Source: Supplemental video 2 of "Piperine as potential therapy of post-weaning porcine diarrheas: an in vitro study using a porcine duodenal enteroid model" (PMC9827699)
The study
The authors grow enteroids from duodenal crypts of weaned piglets and use them to test piperine, a black pepper alkaloid, on processes related to post-weaning diarrhea: oxidative stress, inflammation, barrier leakage and fluid secretion.

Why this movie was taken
It belongs to a set on fluid secretion in 3D enteroids, with enteroid area as the readout. Here the enteroids, embedded in Matrigel in a 48-well plate, receive 5 μM forskolin (an adenylate cyclase activator, which raises cAMP) with no test compound; companion movies show vehicle alone, or forskolin with piperine or chloride channel inhibitors. Single panel, greyscale, apparently transmitted light; no fluorescent marker is described. Imaged on a Cytation 5 reader every 5 min; the printed clock (h:min:s) runs from 0:00:00 to 3:00:00. There are about 37 distinct images, some repeated in the file. Scale bar 1000 μm. Some objects lie out of focus.

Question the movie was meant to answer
Do the size and appearance of the enteroids change over 3 h in forskolin, and if so when, and in which enteroids?

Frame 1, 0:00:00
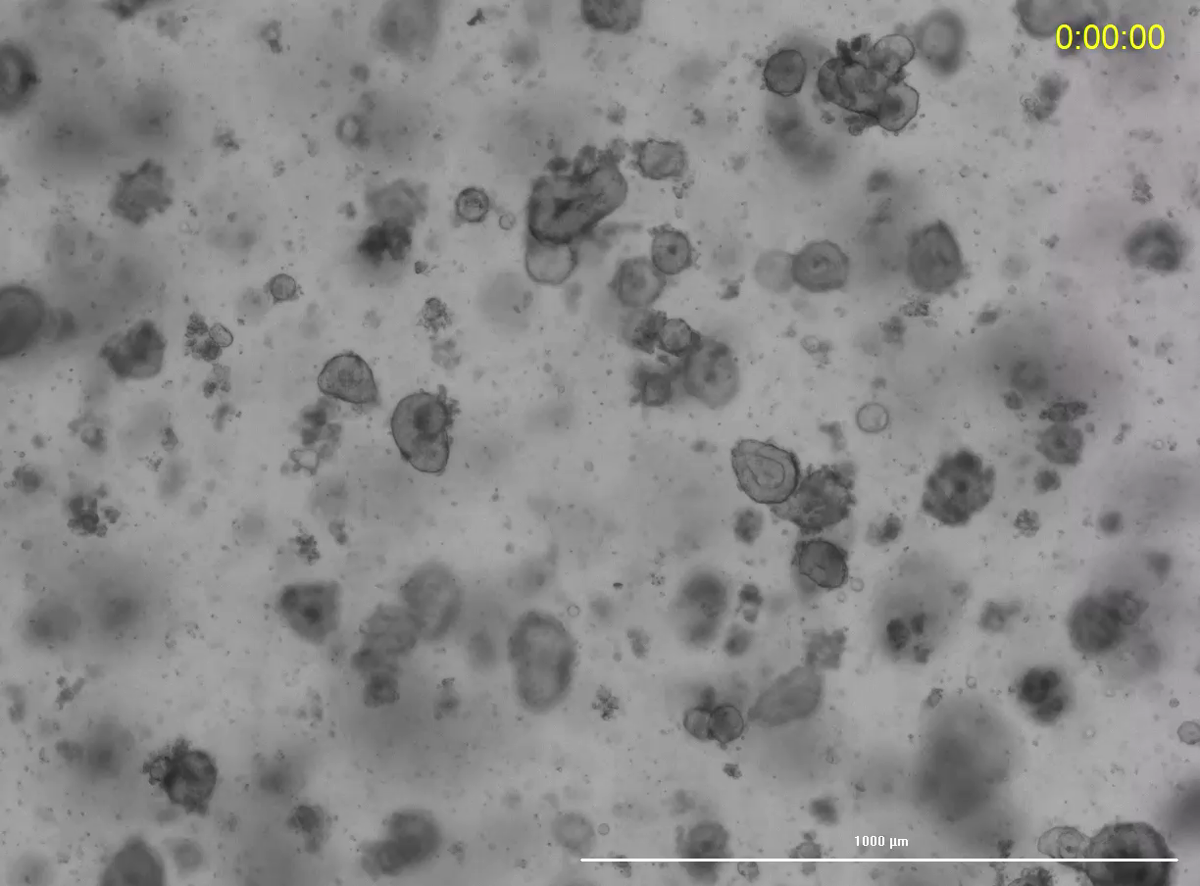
These enteroids are closed sacs of pig duodenal epithelium grown from crypts in Matrigel. A single cell layer, probably a mix of stem, progenitor and differentiated cells, normally faces its apical side inward, so secreted fluid is trapped in the lumen. In intestinal epithelium generally, NKCC1 loads chloride across the basolateral membrane, powered by the Na⁺/K⁺-ATPase, and apical CFTR lets it out; sodium and water follow. Forskolin raises cAMP, and protein kinase A then opens CFTR, as bacterial enterotoxins do through cAMP or cGMP in secretory diarrhea. If tight junctions hold, the sac should inflate and its wall stretch and thin, so area reports net fluid secretion indirectly.

At clock zero the population is mixed. One enteroid, about 110 µm across and touching a rough clump, shows an outer and an inner contour, which fits a tall epithelium about 20–30 µm thick around a modest lumen. Several compact ones have only a small dark center, perhaps a narrow lumen holding shed cells. A few pale, thin-rimmed spheres about 50 µm wide already look cystic, leaving less slack to unfold. Ragged dark clusters are probably dying or fragmented epithelium and may respond poorly. This is the baseline; a single frame cannot show whether secretion has begun.

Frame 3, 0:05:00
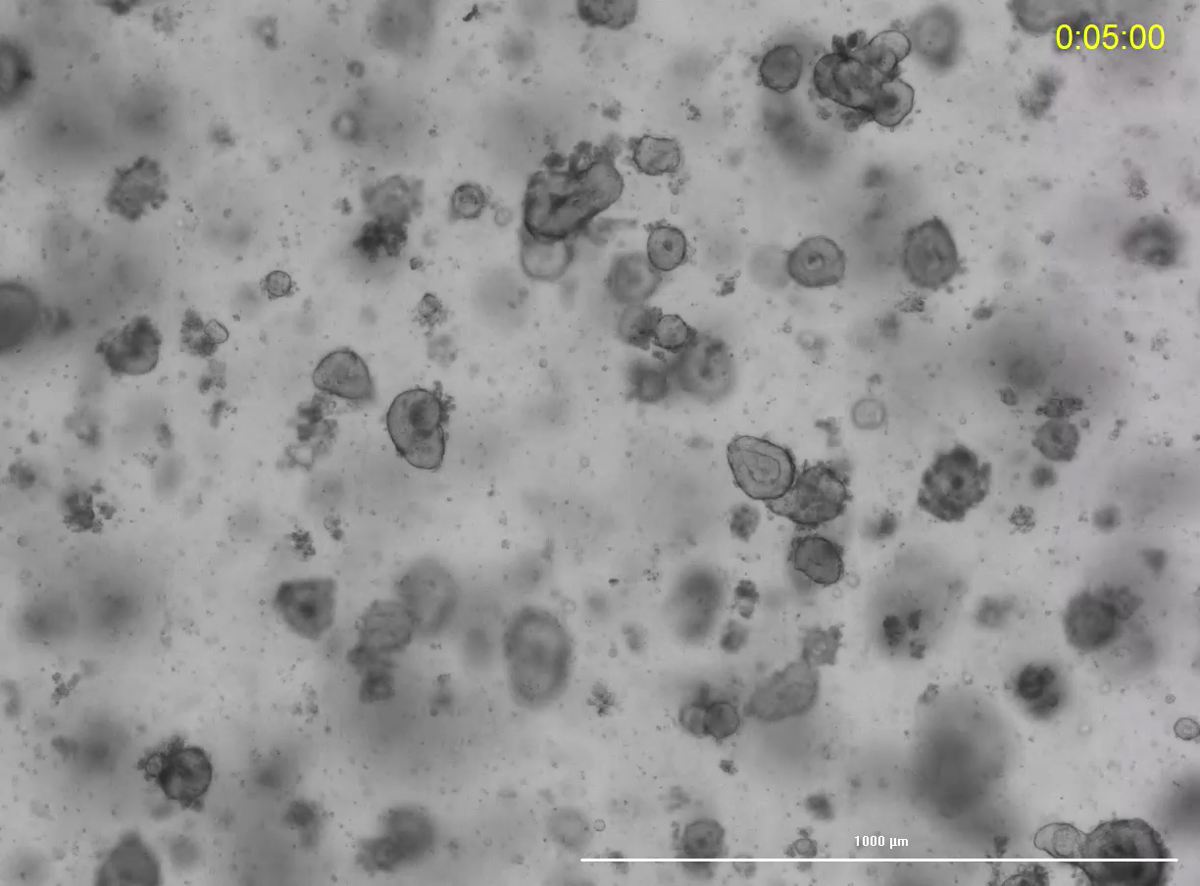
The enteroids have not visibly swollen in these first five minutes. The double-contoured enteroid keeps its roughly 110 µm outline and thick wall, the pale cystic spheres keep their diameters, and the ragged clusters have not changed shape. The whole population shifts together by about 10 µm with a slight change of focus, so small differences in how sharply a lumen shows cannot be read as secretion.

This does not mean the pathway is silent. In other epithelia, forskolin raises cAMP and opens CFTR within minutes, but area reports accumulated fluid, so it lags behind channel opening. A sphere that gains 10% in volume widens by only about 3%, or 3–4 µm in the largest of these, barely resolvable here. Early fluid could also enlarge a lumen without moving the outer wall if the tall cells flatten or shrink as they lose chloride. Forskolin may also still be diffusing through the Matrigel.

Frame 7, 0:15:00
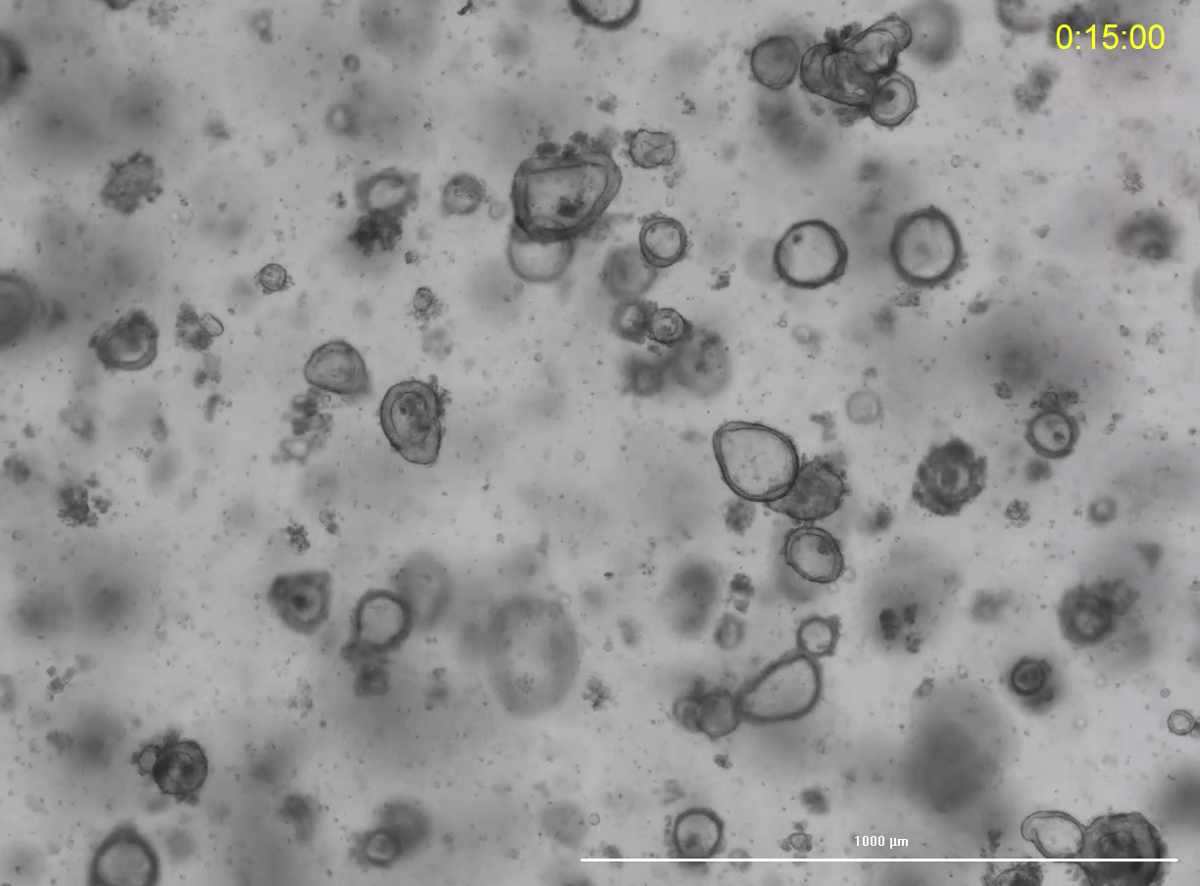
Many enteroids are now secreting fluid into their lumens faster than it leaves. By 10 min, clear lumens had opened inside several compact sacs while their outer walls had moved only slightly. By 15 min the outer walls have followed: the double-contoured enteroid has widened from about 110 to 140 µm, and a compact one from about 95 to 120 µm, roughly doubling its enclosed volume. Its wall thinned from about 20 to 10 µm between 10 and 15 min, so the cells are probably flattening as the sac stretches. Its dark central body now lies against the wall, as a loose shed cell would.

The retained fluid implies reasonably tight junctions. In the vehicle companion movie no followed in-focus enteroid has swollen by this time, so forskolin is the likely trigger. The delay fits cAMP-driven anion secretion, but enteroids in the CFTRinh-172 companion swell on nearly the same schedule, so how much of it runs through CFTR is open.

Response is uneven: small pale cysts and many ragged clusters barely change. However, some rough-edged enteroids open lumens, so a ragged border alone does not mean dead epithelium.

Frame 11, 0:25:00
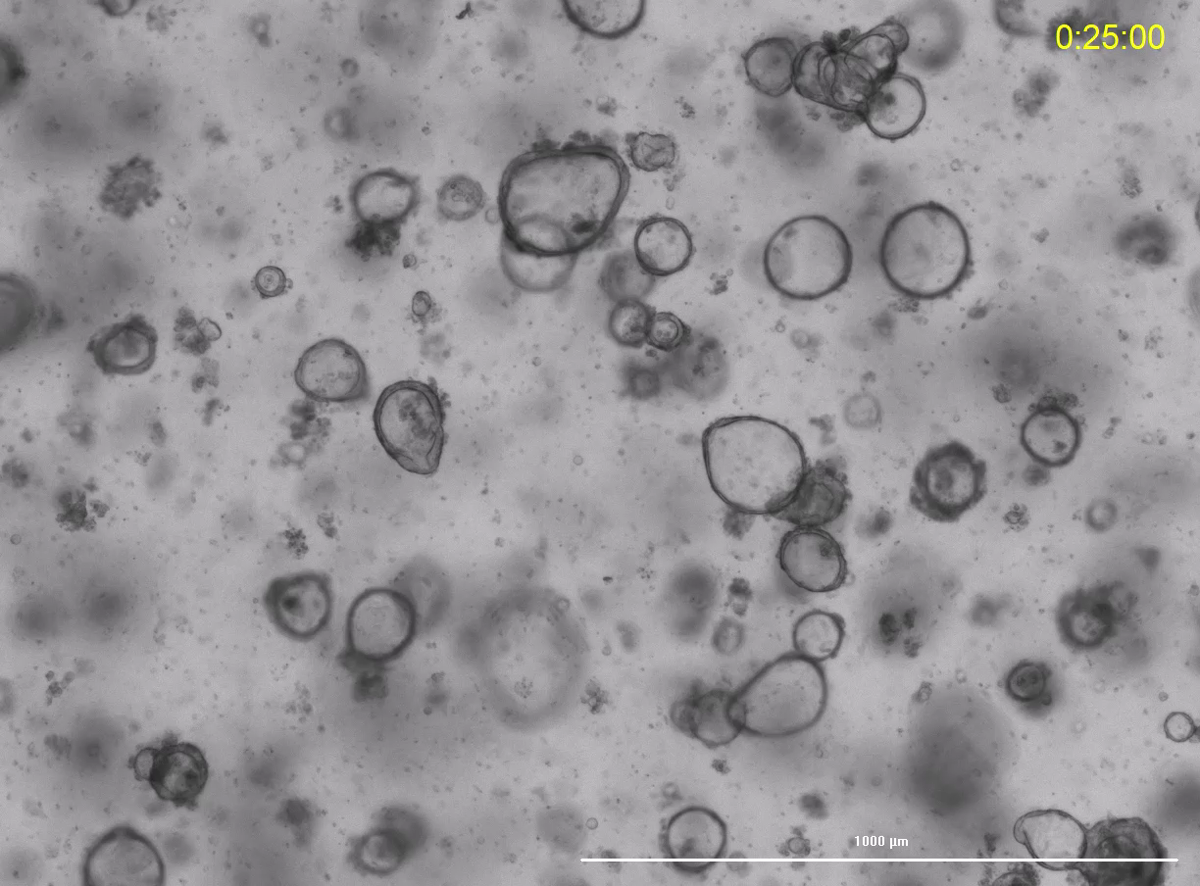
Net fluid secretion is continuing without a plateau. The double-contoured enteroid has widened from about 140 to 170 µm and the compact one from about 120 to 145 µm, each enclosing roughly 1.75 times its volume at 15 min. The gain is spread across both five-minute steps, which suggests sustained ion transport rather than a brief burst.

The sacs are also becoming rounder: a thick-walled, angular enteroid grows from about 180 to 215 µm as its corners smooth out, and a triangular one becomes nearly spherical. Luminal pressure probably unfolds slack epithelium first, then stretches it; rims thin, so cells are probably flattening further. No obvious collapse occurs, so junctions still appear to hold.

Some enteroids lag. A thick, ragged-edged one widens its lumen while its outer border barely moves, repeating the sequence seen in earlier responders. Several ragged clusters and a small pale cyst remain unchanged, perhaps lacking an intact barrier or sufficient CFTR activity.

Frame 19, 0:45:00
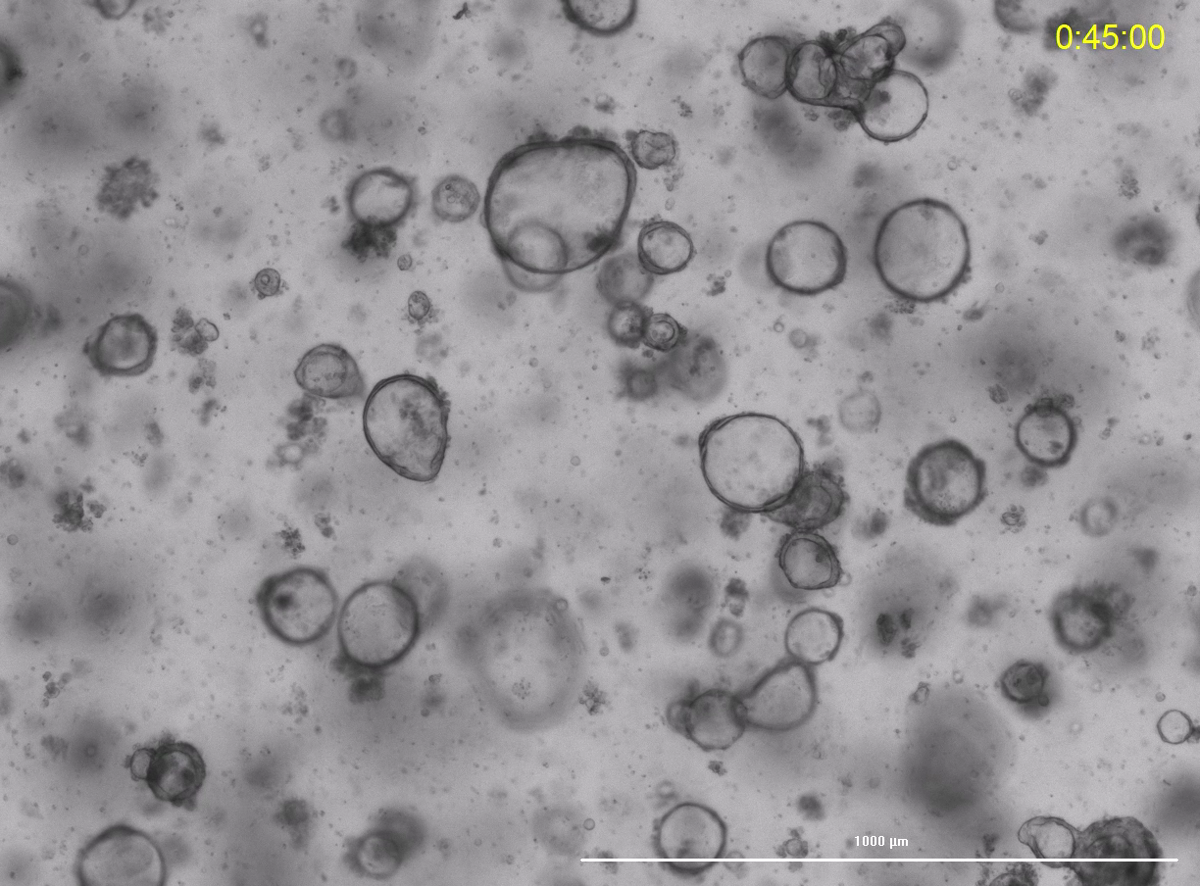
The population has split: some enteroids are still inflating while others lose luminal fluid. The largest clearly focused one widens from about 210 to 250 µm, and the thick, ragged laggard opens its lumen further as its wall thins.

The compact early responder instead peaks near 155–160 µm at 35 min, then shrinks to about 130 µm by 45 min, losing roughly 40% of its volume in ten minutes. Its wall visibly thickens, as expected if stretched cells recoil and become taller. Its larger neighbour swells until 40 min, to about 190 µm, then loses some 30% in five minutes. The double-contoured enteroid rounds up to about 185 µm by 35 min, drops to about 175 µm by 40 min and then holds. A small enteroid beside the largest and several others also shrink, some with puckered or angular walls.

CFTR shutting off would only stop growth, so emptying needs an outflow. Pressure-driven leakage through strained junctions or a small tear is plausible, although no breach is visible; reabsorption is an alternative. The staggered timing favours a limit within each enteroid over forskolin running out. Intact junctions can no longer be assumed throughout.

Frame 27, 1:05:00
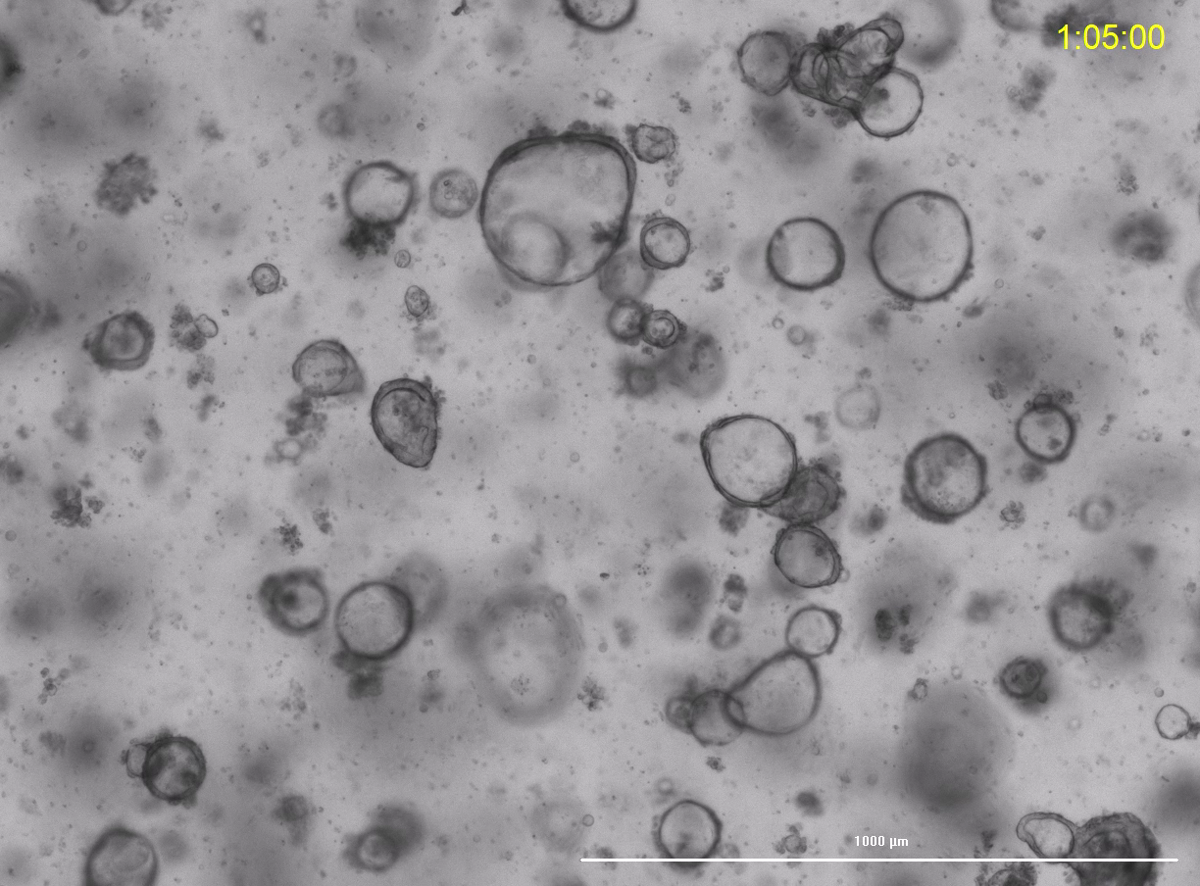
The enteroids now deflate abruptly and refill, so secretion seems to outlast the loss of fluid. The pear-shaped enteroid holds near 145 × 180 µm until 1:00, then drops to about 115 × 150 µm within five minutes, losing roughly half its volume as its wall thickens and folds inward. The compact early responder refills from about 133 to 144 µm by 0:55, drops to about 122 µm by 1:00 and is already regaining width at 1:05. A small enteroid beside the largest sac is smallest at 1:00, with a thick puckered wall, and refilling by 1:05. The double-contoured one shrinks to roughly 145–150 µm by 0:55, then recovers to about 160 µm.

Such sudden emptying weakens the case for reabsorption and favours a brief opening at junctions or a small tear, though neither is resolved. Other porcine spheroids stimulated with guanylin also collapse suddenly and swell again, which the authors read as reversible rupture (PMC8235647); Hydra spheroids show similar swell–rupture cycles (PMC8664257). Shrinkage at 45 min therefore need not have meant lasting barrier failure.

A teardrop-shaped sac that lost fluid at 45 min also refills. Area now reflects secretion minus intermittent loss.

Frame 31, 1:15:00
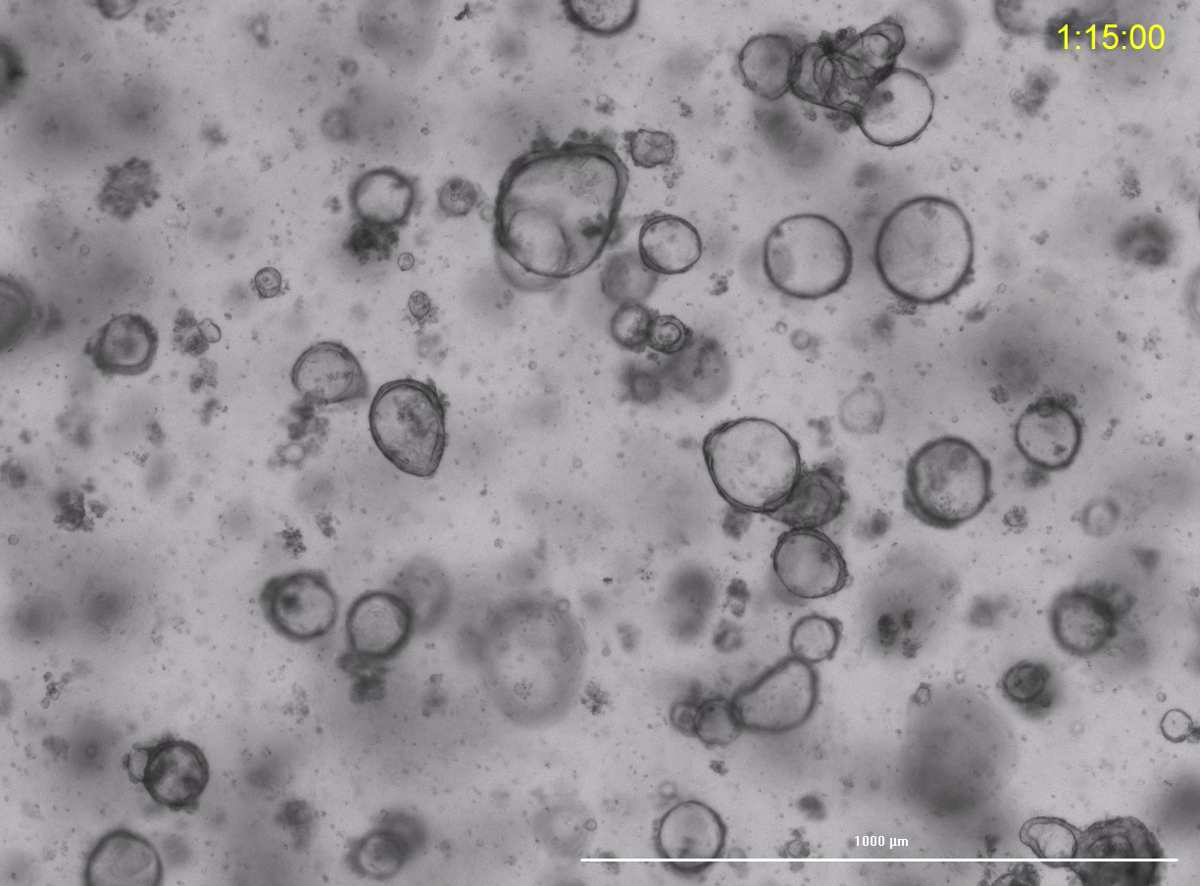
The enteroids keep cycling out of step, and the largest sac has now joined in. It narrows from about 255 to 240 to 220 µm, losing some 35–40% of its volume as its wall thickens. It empties over two intervals, faster in the second, so not every loss is a sudden rupture; a persistent leak through strained junctions or a small defect is plausible, and reabsorption cannot be excluded. Another sac drops from about 130 to 115 µm, while the teardrop-shaped one loses width by 1:10 and then roughly holds.

Meanwhile the small enteroid beside the largest swells from about 85 to 100 µm, gaining some 60% in volume and nearly regaining the size it had before first losing fluid. The pear-shaped one refills to about 130 × 163 µm as its wall smooths out, and the compact early responder to nearly 150 µm. Emptying therefore left their epithelia able to secrete and hold fluid, which supports resealing. Neighbours in the same forskolin moving oppositely points to limits within each enteroid, and pooled area would hide these cycles.

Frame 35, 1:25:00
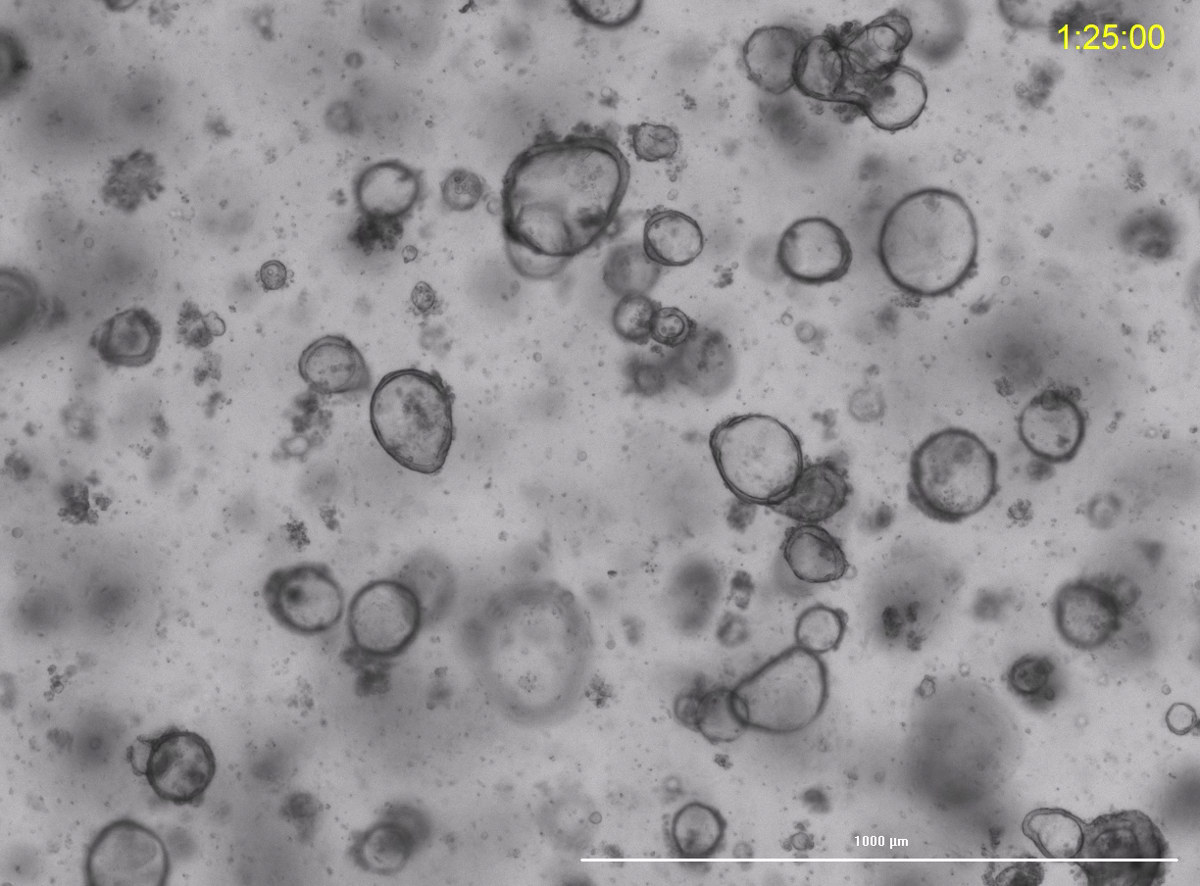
The enteroids keep secreting while more of them reach the point of emptying. A round neighbour of the largest in-focus smooth cyst drops from about 145 to 115 µm by 1:20, losing roughly half its volume, and another falls from about 117 to 87 µm. Two more hold until 1:20, then shrink by 1:25. Each keeps an open lumen inside a visibly thicker wall, so the stretched epithelium probably recoils until pressure falls, rather than collapsing completely. Losses within one interval again fit a brief leak better than reabsorption.

The largest sac loses a further fifth of its volume by 1:20, reaching about 205 µm, and then holds; it has given up roughly half the volume it had at 1:05. Its slower release over three intervals then ends, so its leak has probably closed or now balances inflow.

The pear-shaped enteroid refills to about 140 × 175 µm, close to its size before emptying. Its volume gain is similar to the previous ten minutes, suggesting that secretion has not run down there. The teardrop-shaped one regains about 155 µm, and a smooth cyst near 165 × 180 µm roughly holds.

